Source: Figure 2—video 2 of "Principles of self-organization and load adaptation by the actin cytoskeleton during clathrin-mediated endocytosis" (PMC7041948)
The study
The authors combine computer models of the membrane and of branched actin filaments with live imaging, molecule counting and cryo-electron tomography, to ask how actin is organised and produces force at endocytic pits in mammalian cells.

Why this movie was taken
It shows the genome-edited cells used to follow the Arp2/3 complex, which nucleates branched actin, at endocytic sites. Human induced pluripotent stem cells express, from their own genes, ArpC3 (an Arp2/3 subunit) fused to tagGFP2 and the µ2 subunit of the clathrin adaptor AP2 fused to tagRFP-T, which marks sites of clathrin-mediated endocytosis. No drug treatment is mentioned. Three panels show the same field: left, ArpC3-GFP alone (inverted contrast, dark is bright signal); middle, merge with ArpC3-GFP green and AP2-RFP magenta (overlap looks white); right, AP2-RFP alone (inverted). TIRF microscopy, so only signal near the coverslip is seen. Frames were taken every 2 s for 3 min; the printed clock appears to be min:s. Scale bar 2 µm.

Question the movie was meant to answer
Where and when does ArpC3 signal appear and disappear, relative to AP2 spots?

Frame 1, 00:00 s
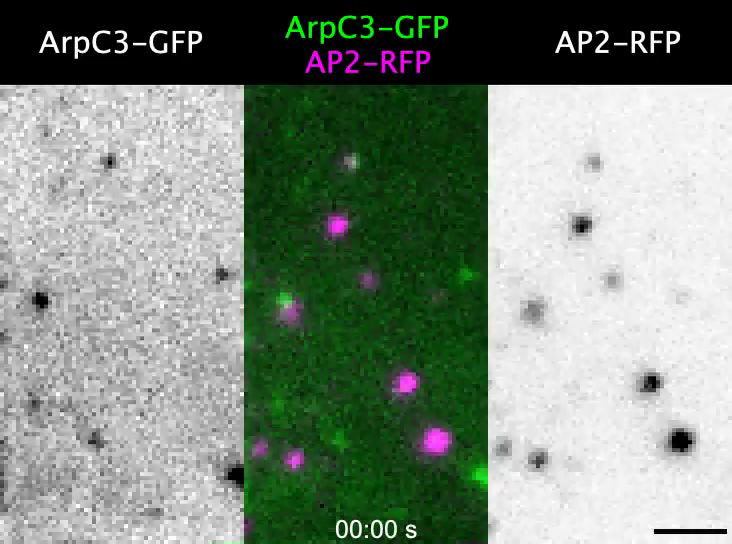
The ventral membrane of this stem cell is taking up cargo through clathrin-coated pits. AP2 binds the lipid PI(4,5)P2, cargo and clathrin, so an AP2 spot marks a coat being built or maintained at the membrane. From other work, the coat helps bend the membrane, and Arp2/3, switched on by activators such as N-WASP, nucleates branched actin filaments whose growth helps pull the pit inward and complete the neck, usually late in a site's life. Both tags are on the endogenous genes, so the spots should reflect near-native protein levels. The movie asks when Arp2/3 joins each site and leaves it.

At this moment the sites are out of step. The richest AP2 coats carry no distinct ArpC3 spot, so a large coat alone does not imply a detectable Arp2/3 network. One faint AP2 site overlaps ArpC3, and another, moderately bright, has a strong ArpC3 spot about 0.3 µm to its side, perhaps an asymmetric actin network or an unrelated neighbour. The faint overlapping site could be gaining AP2 or losing it; one frame cannot tell. Several ArpC3 spots, including a bright one at the field's edge, lack AP2, and may be actin on vesicles or endosomes, other cortical actin, or pits that have already lost their adaptor.

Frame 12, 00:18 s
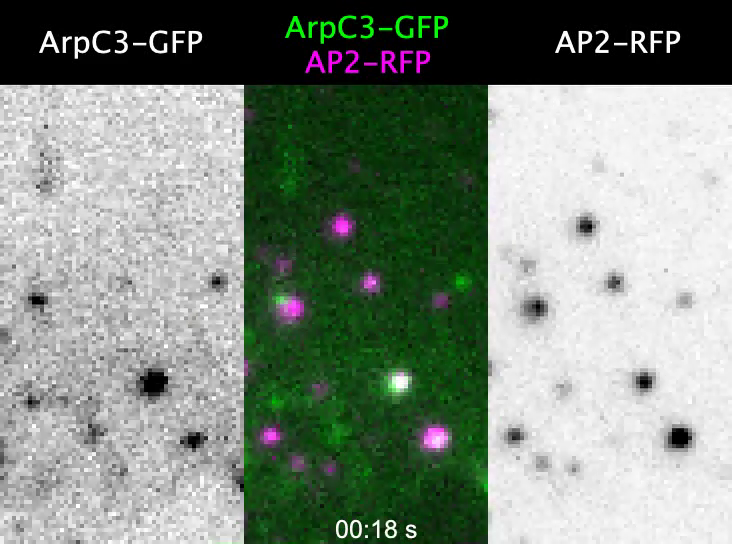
Arp2/3 has now joined two mature coats, and at the first it assembled in a rapid burst. The AP2-rich site in the lower half of the field has only a trace of ArpC3 at 10–12 s; the spot is distinct by 14 s and roughly twice as strong by 18 s, while AP2 remains with at most slight dimming. New branches forming on existing filaments could build a network this fast, but so could a sudden arrival of an activator such as N-WASP; the rise is nearly linear and does not separate them. The largest coat gained ArpC3 more gradually from about 10 s. Another bright coat stays ArpC3-free, so AP2 content alone does not set the timing.

The faint overlapping site was ending: ArpC3 was gone by 4 s and AP2 then faded almost completely, consistent with internalization and uncoating, or with abortive disassembly. At the site with offset ArpC3, that spot weakened while AP2 increased, so it did not mark the coat's imminent loss. Elsewhere, faint new AP2 sites appear without clear ArpC3, presumably early coats.

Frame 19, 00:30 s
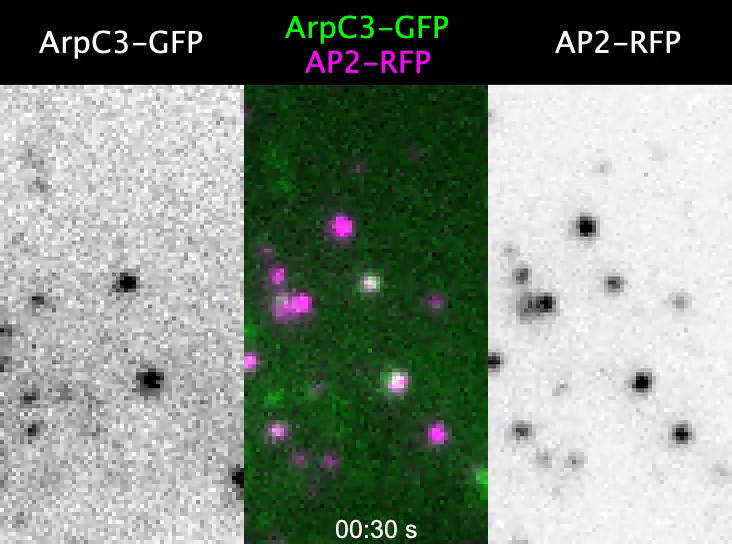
Arp2/3 comes and goes at the largest coat within about 18 s, and the coat loses about half of its AP2 as the network peaks and fades. ArpC3 is strongest at 18–20 s, fades from about 22 s and is gone by 28 s, while AP2 falls between 18 and 26 s and then holds steady. One pit probably budded from a larger or clustered coat and left the rest behind; in fibroblasts, coats can persist after a scission event (PMC3062526). Partial disassembly without internalization would look similar. The burst site holds strong ArpC3 for about 10 s and weakens only by 30 s, with little AP2 loss, so network disassembly has probably begun there.

A smaller coat in the middle of the field recruits Arp2/3 steadily from about 20 s while its AP2 holds, and at lower left a coat has just gained a weak spot. The brightest upper coat remains ArpC3-free.

The offset site now resolves into two AP2 domains, with the fading ArpC3 beside the weaker one. The earlier asymmetry may therefore reflect neighbouring pits rather than one lopsided network.

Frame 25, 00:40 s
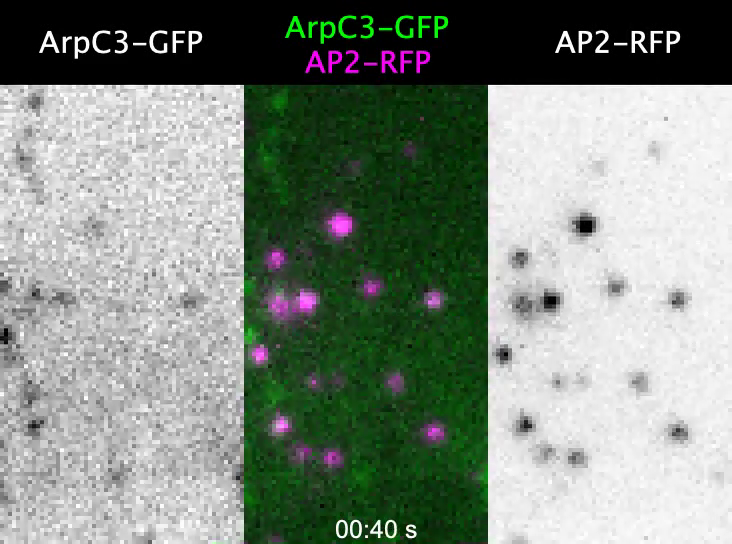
Two Arp2/3 networks have now come apart within seconds, but AP2 behaved differently at each. At the burst site, ArpC3 falls steeply from 30 to 36 s and is nearly gone by 38 s, ending a lifetime of roughly 25 s. AP2 halves with it between 30 and 34 s and then stays as a dim spot. This coupled loss fits a pit budding inward and uncoating, with the remnant perhaps a residual coat or neighbouring pit; scission itself is not visible.

The mid-field coat holds its AP2 while ArpC3 collapses between 32 and 36 s, and has lost only about a third of it by 40 s. Network disassembly can therefore run ahead of AP2 loss, and does not by itself show that a coat was internalized. The debranching is probably driven by cofilin, GMF or coronin, though none is labelled.

At lower left, ArpC3 peaks around 34 s and weakens while AP2 strengthens, and a coat at the left edge of the field carries ArpC3 most clearly at 34–36 s. The small coat at right gains AP2 and, by 40 s, a faint ArpC3 trace, possibly early recruitment.

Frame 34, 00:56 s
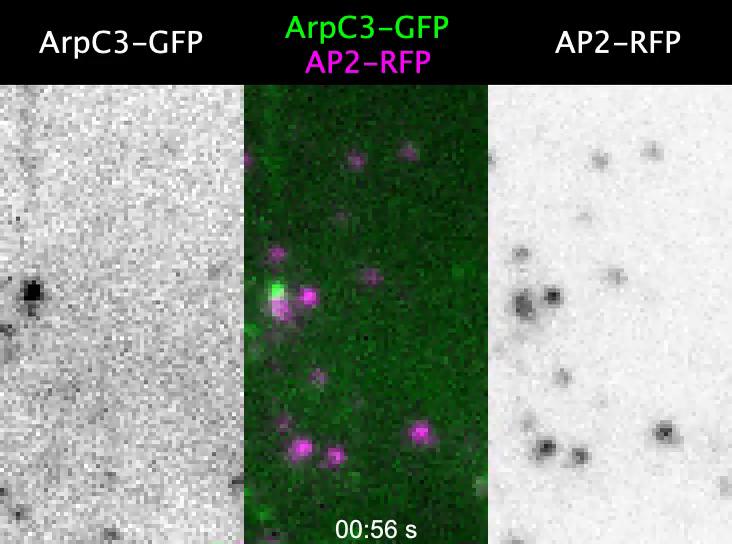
The brightest upper coat, ArpC3-free for the first half minute, has now recruited Arp2/3 and been lost. A diffuse ArpC3 trace at 40 s sharpens into a modest spot by 46 s and is gone by 54 s. AP2 dims from about 50 s, then nearly vanishes between 54 and 56 s. This fits internalization and uncoating, and its long wait suggests Arp2/3 activation follows pit maturity rather than coat size.

The coats that shed Arp2/3 earlier are running down too. The mid-field coat, ArpC3-free since about 38 s, falls to about a third of its peak AP2 by 52 s, and the remnant at the burst site is gone by 50 s. Both fit slow uncoating after a bud, or disassembly of leftover coat. At lower left, ArpC3 is lost by about 44 s and AP2 fades over the next 10 s; the left-edge coat follows a similar order. At the small right-hand coat, AP2 instead drops sharply by 44 s while ArpC3 lingers a few seconds, perhaps on actin around a departing vesicle.

At the paired domains, Arp2/3 assembles again, strong by 50 s and persisting about 0.3 µm from the centre of the left domain. Recurrence at that edge makes a lopsided network more plausible, though a hidden neighbouring structure remains possible.

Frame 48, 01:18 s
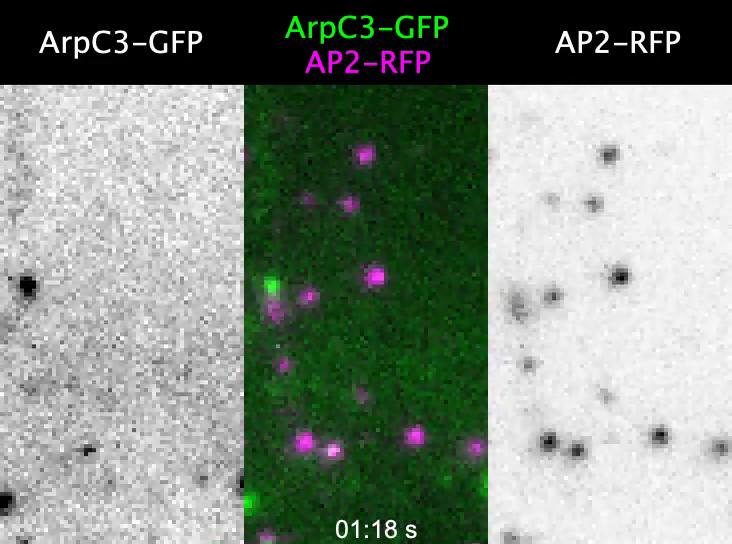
Arp2/3 has now carried a weak coat through to disappearance, while other coats shrink or grow without it. At the small upper right-hand site, a faint ArpC3 trace at 58 s is distinct by 60 s and peaks at 64–66 s with AP2 still steady; both then fall from about 68 s and are gone by 76 s. This fits late actin assembly around an internalizing, uncoating pit, and shows that a coat need not be AP2-rich to recruit Arp2/3.

The mid-field coat, reduced to a faint spot, regrows at the same place to become one of the richest in about 20 s with no ArpC3, presumably a new coat on a reused site. The bright right paired domain loses about two-thirds of its AP2 between 54 and 62 s without ArpC3. Two small sites, one above the paired domains and one below, also vanish by 64 s without detectable ArpC3. These coats either disassembled or needed little branched actin; in the same cell type, about 30% of events finish without detectable actin assembly (PMC9217951).

At the left paired domain, Arp2/3 stays strong for about 30 s as AP2 becomes weaker and diffuse. Such persistence suggests continued nucleation on a stalled pit or a neighbouring structure. In the lower pair, the right coat gains ArpC3 only at 76–78 s, with AP2 still intact.

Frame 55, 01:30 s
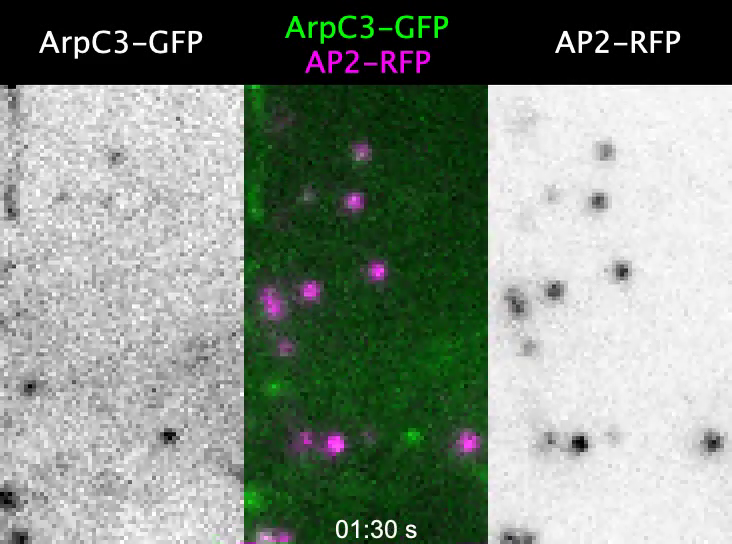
Branched actin completes short cycles at several coats here, and only one clearly goes with coat loss. At the lower right coat, which is what remained of the richest coat of the opening, AP2 is already falling by 1:22–1:24. ArpC3 appears at 1:26, is strong by 1:28 and outlasts AP2, which is gone at 1:30. This order fits a pit that is internalizing and uncoating, with actin lingering around the new vesicle near the membrane. The site has thus hosted two Arp2/3 bursts, the first with partial AP2 loss and this one with complete loss.

In the lower pair, the right coat loses its ArpC3 by 1:30 yet ends richer in AP2, so that burst did not remove the coat. Its left neighbour loses much of its AP2 without a distinct ArpC3 spot. A coat just below the paired domains goes from strong AP2 at 1:26 to about half at 1:30, also without ArpC3. The topmost coat gains ArpC3 at 1:24 and loses most of it by 1:30, retaining its AP2 with little dimming.

At the paired domains, the long-lived network disassembles between 1:20 and 1:26, shifting about 0.3 µm farther from the left domain as it fades, while AP2 strengthens. The actin was therefore only loosely tied to that coat, or belonged to a neighbouring structure.

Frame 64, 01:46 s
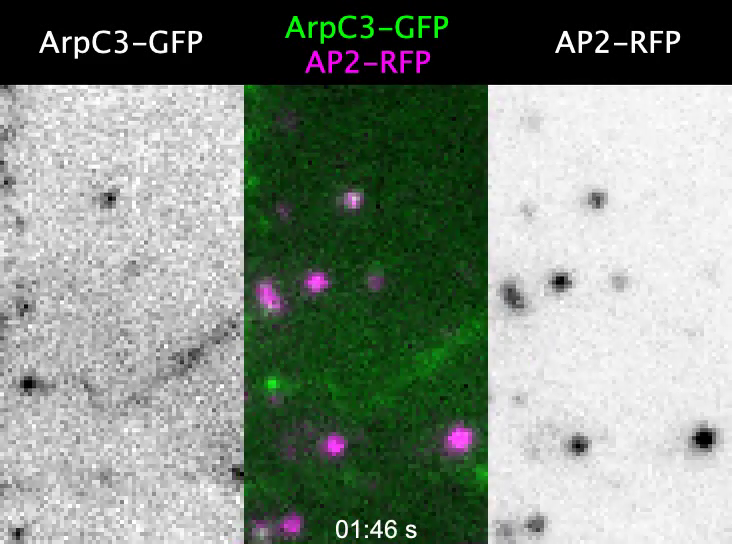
Arp2/3 now accompanies the loss of another coat. Right of mid-field, a coat keeps most of its AP2 until about 1:38; a faint ArpC3 spot appears at 1:40 as AP2 dims, and at 1:44 ArpC3 is clearest with AP2 almost undetectable. This fits internalization and uncoating. Weak AP2 flickers back at the site at 1:46, which could be residual coat, a vesicle still close to the membrane or a new coat.

The topmost coat loses its remaining AP2 by about 1:38, within some 6 s of ArpC3 leaving, so its burst was probably also part of a productive event. The coat below the paired domains disappears by 1:32 with no ArpC3 at any stage, so abrupt AP2 loss does not require a visible network. At the lower right, ArpC3 outlives AP2 by about 6 s before disassembling.

The next upper coat recruits Arp2/3 at 1:44–1:46 with AP2 still present. The rightmost coat enriches AP2 without ArpC3, so it is presumably still growing.

Arp2/3 also sharpens along a long, AP2-free band, probably a ruffle or cell edge near the coverslip: branched actin separate from endocytosis.

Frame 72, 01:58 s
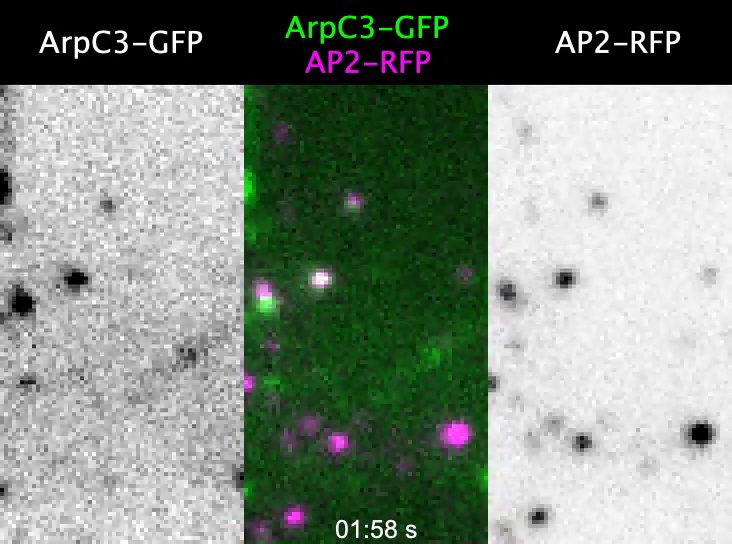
Arp2/3 is building strong networks at two neighbouring sites while their coats are still present. The AP2-rich coat left of mid-field has no distinct ArpC3 spot at 1:46, gains a faint one by 1:50 and is strong by 1:52, with AP2 nearly steady to 1:58. As in the first burst, branching off existing filaments or a sudden supply of activator could give this rise.

At the elongated coat to its left, ArpC3 grows more gradually from a weak spot and is very strong by 1:58. It concentrates at the lower end as AP2 there fades and the upper end stays AP2-rich. This fits one end budding from a larger coat, or two adjacent pits at different stages; neither scission nor separate membranes are visible.

The next upper coat's ArpC3 peaks near 1:48–1:50, then weakens as AP2 dims without disappearing, so its outcome is open. The rightmost coat remains AP2-rich and ArpC3-free. Along the AP2-free band, Arp2/3 fades modestly and shortens, so that cortical network is turning over too.

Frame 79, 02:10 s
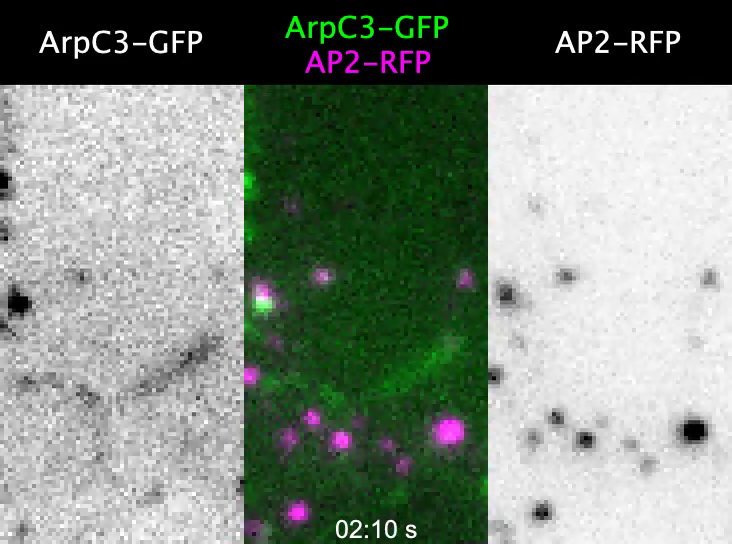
Arp2/3 is leaving two coats as AP2 is lost, but it persists at a third. At the AP2-rich coat left of mid-field, ArpC3 stays strong until 2:04, then falls to a trace by 2:10. Its AP2 holds until about 2:06 before dimming, so the network lasted roughly 20 s; uncoating may be under way, but the coat is still visible. The upper coat left open in my last note loses ArpC3 by 2:04 and nearly all AP2 by 2:08, which fits internalization. The elongated coat keeps dense Arp2/3 at its lower end, pointing to continued nucleation or a stalled pit.

Smaller coats below mid-field and at right gain AP2 without clear ArpC3, presumably still assembling.

The AP2-free band rebuilds and lengthens, and fainter arms meet it in a Y. This makes a contact between neighbouring stem cells more plausible than the simple ruffle or edge I proposed, although membranes are unlabelled. If so, the field spans several cells.

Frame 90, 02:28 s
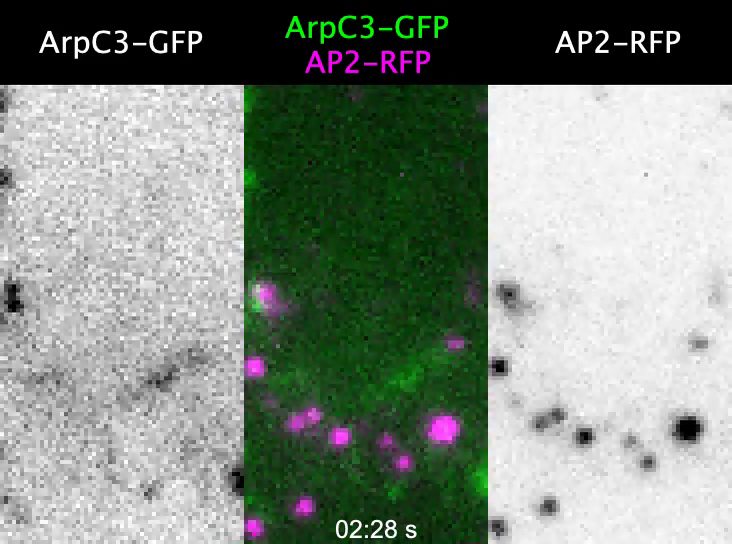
Arp2/3 now accompanies the end of one coat after leaving another that was already dimming. Left of mid-field, the ArpC3 trace is lost by about 2:16, while AP2 fades more slowly and is gone by about 2:22. This fits internalization with gradual uncoating, although slow disassembly of a coat remnant could look the same. The small right-hand coat, which I took to be still assembling, gains a compact ArpC3 spot at one side by 2:18–2:20. Its AP2 then dims and nearly vanishes by 2:28, after ArpC3 has gone, so this late burst lasted only about 8 s.

At the elongated coat, Arp2/3 weakens and spreads from the lower end along one flank while AP2 persists. Nucleation sites have probably shifted around a stalled or clustered coat.

About 0.6 µm from the richest coat, an ArpC3 spot with no AP2 of its own appears for roughly 10 s and leaves without AP2 loss from the coat. At that distance it is more likely a separate structure, such as an actin-coated vesicle or a cortical patch, than an attempt by the coat itself. Other coats, including one at the band's upper end, gain AP2 without distinct ArpC3.

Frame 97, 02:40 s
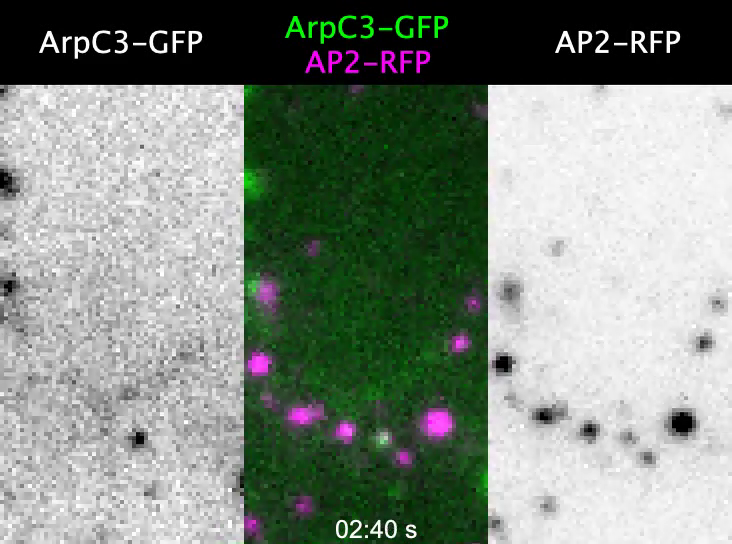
Arp2/3 has just burst onto one of the weakest coats, beside the richest one. The coat has only a trace of ArpC3 at 2:38 and a compact, strong spot at 2:40, while its dim AP2 is still detectable. Arp2/3 recruitment therefore does not require a large coat; a rise within about 2 s points to an abrupt local trigger, but cannot separate new activator from branching that feeds on itself. Whether this pit is internalizing is still open.

At the elongated coat, Arp2/3 withdraws from the flank by 2:32, concentrates at the upper end and weakens by 2:40, as AP2 becomes more diffuse. The shift back supports nucleation moving around a stalled or clustered coat.

Elsewhere AP2 changes without distinct ArpC3: both right-hand coats near the band grow, a faint coat appears above mid-field, and the lowest left coats dim, perhaps aborting. The AP2-free band stays dense until about 2:36, then loses roughly half of its Arp2/3 contrast by 2:40, so the cortical network is again turning over. At the left edge, an AP2-free ArpC3 spot strengthens.

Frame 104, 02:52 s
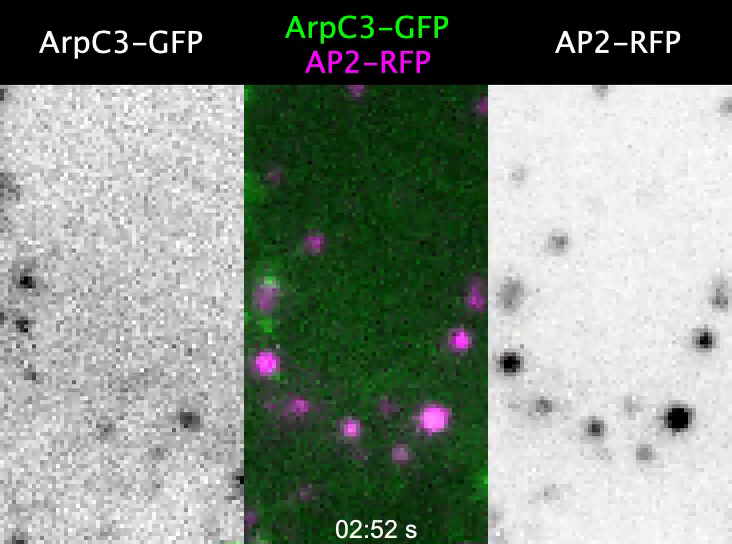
Arp2/3 has left the weak coat beside the richest one, and the coat has followed. ArpC3 is strong at 2:40–2:42, fades at 2:44 and is essentially gone by 2:46, while the dim AP2 falls alongside it and disappears over the next few seconds. This order fits internalization and uncoating after a burst of only about 6 s, though collapse of a small coat could look similar.

The richest coat, long without a spot of its own, now recruits Arp2/3: a trace at 2:50 becomes a distinct spot centred on the coat by 2:52, with AP2 intact. Fainter ArpC3 appears at two neighbouring coats, too weak to call established networks.

At the elongated coat, Arp2/3 rebuilds at the upper end until about 2:50, so the weakening I noted was temporary. A second, AP2-free spot assembles just below by 2:44–2:46, then fades. At lower left, one coat loses about half of its AP2 without distinct ArpC3, so it may be disassembling rather than budding. The AP2-free band disperses to near background by about 2:48.

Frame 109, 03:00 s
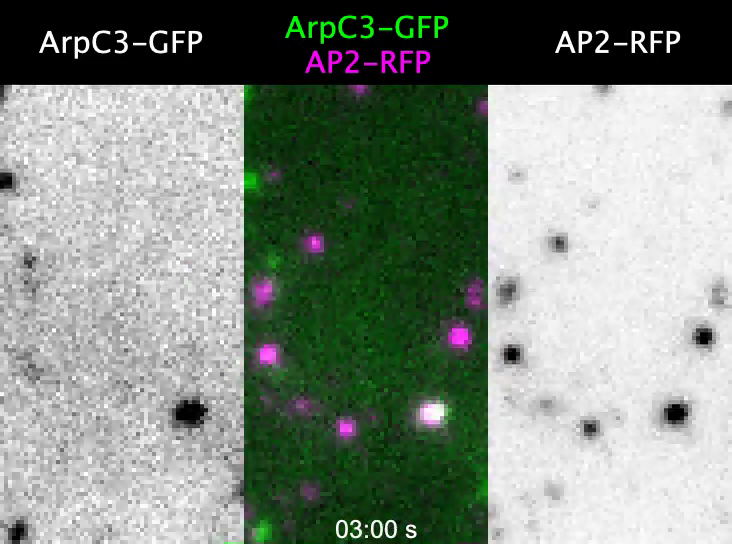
Arp2/3 has now built one of the movie's strongest networks on the richest coat. The modest spot at 2:52 more than doubles by 2:56, then stays strong and broadens slightly to 3:00, while AP2 dims only by roughly a tenth. The spot's centre is at the limit of the display by 2:56, so the apparent levelling off does not show that branching has reached balance. A large coat can therefore wait a long time and then recruit Arp2/3 within seconds, which fits local activation better than gradual build-up with coat size. The recording ends before showing whether this pit internalizes.

The small coat just below it loses its AP2 by about 2:58, and its faint ArpC3 never becomes an established network, so it probably aborted or needed little branched actin. The other faint ArpC3 trace strengthens slightly to 2:56 and then disappears while its coat remains.

At the elongated coat, Arp2/3 weakens again above the persisting AP2, and the AP2-free spot below is lost by 2:56. Two spots at the left margin strengthen without clear AP2, so not all Arp2/3 assembly here is tied to a detectable coat.

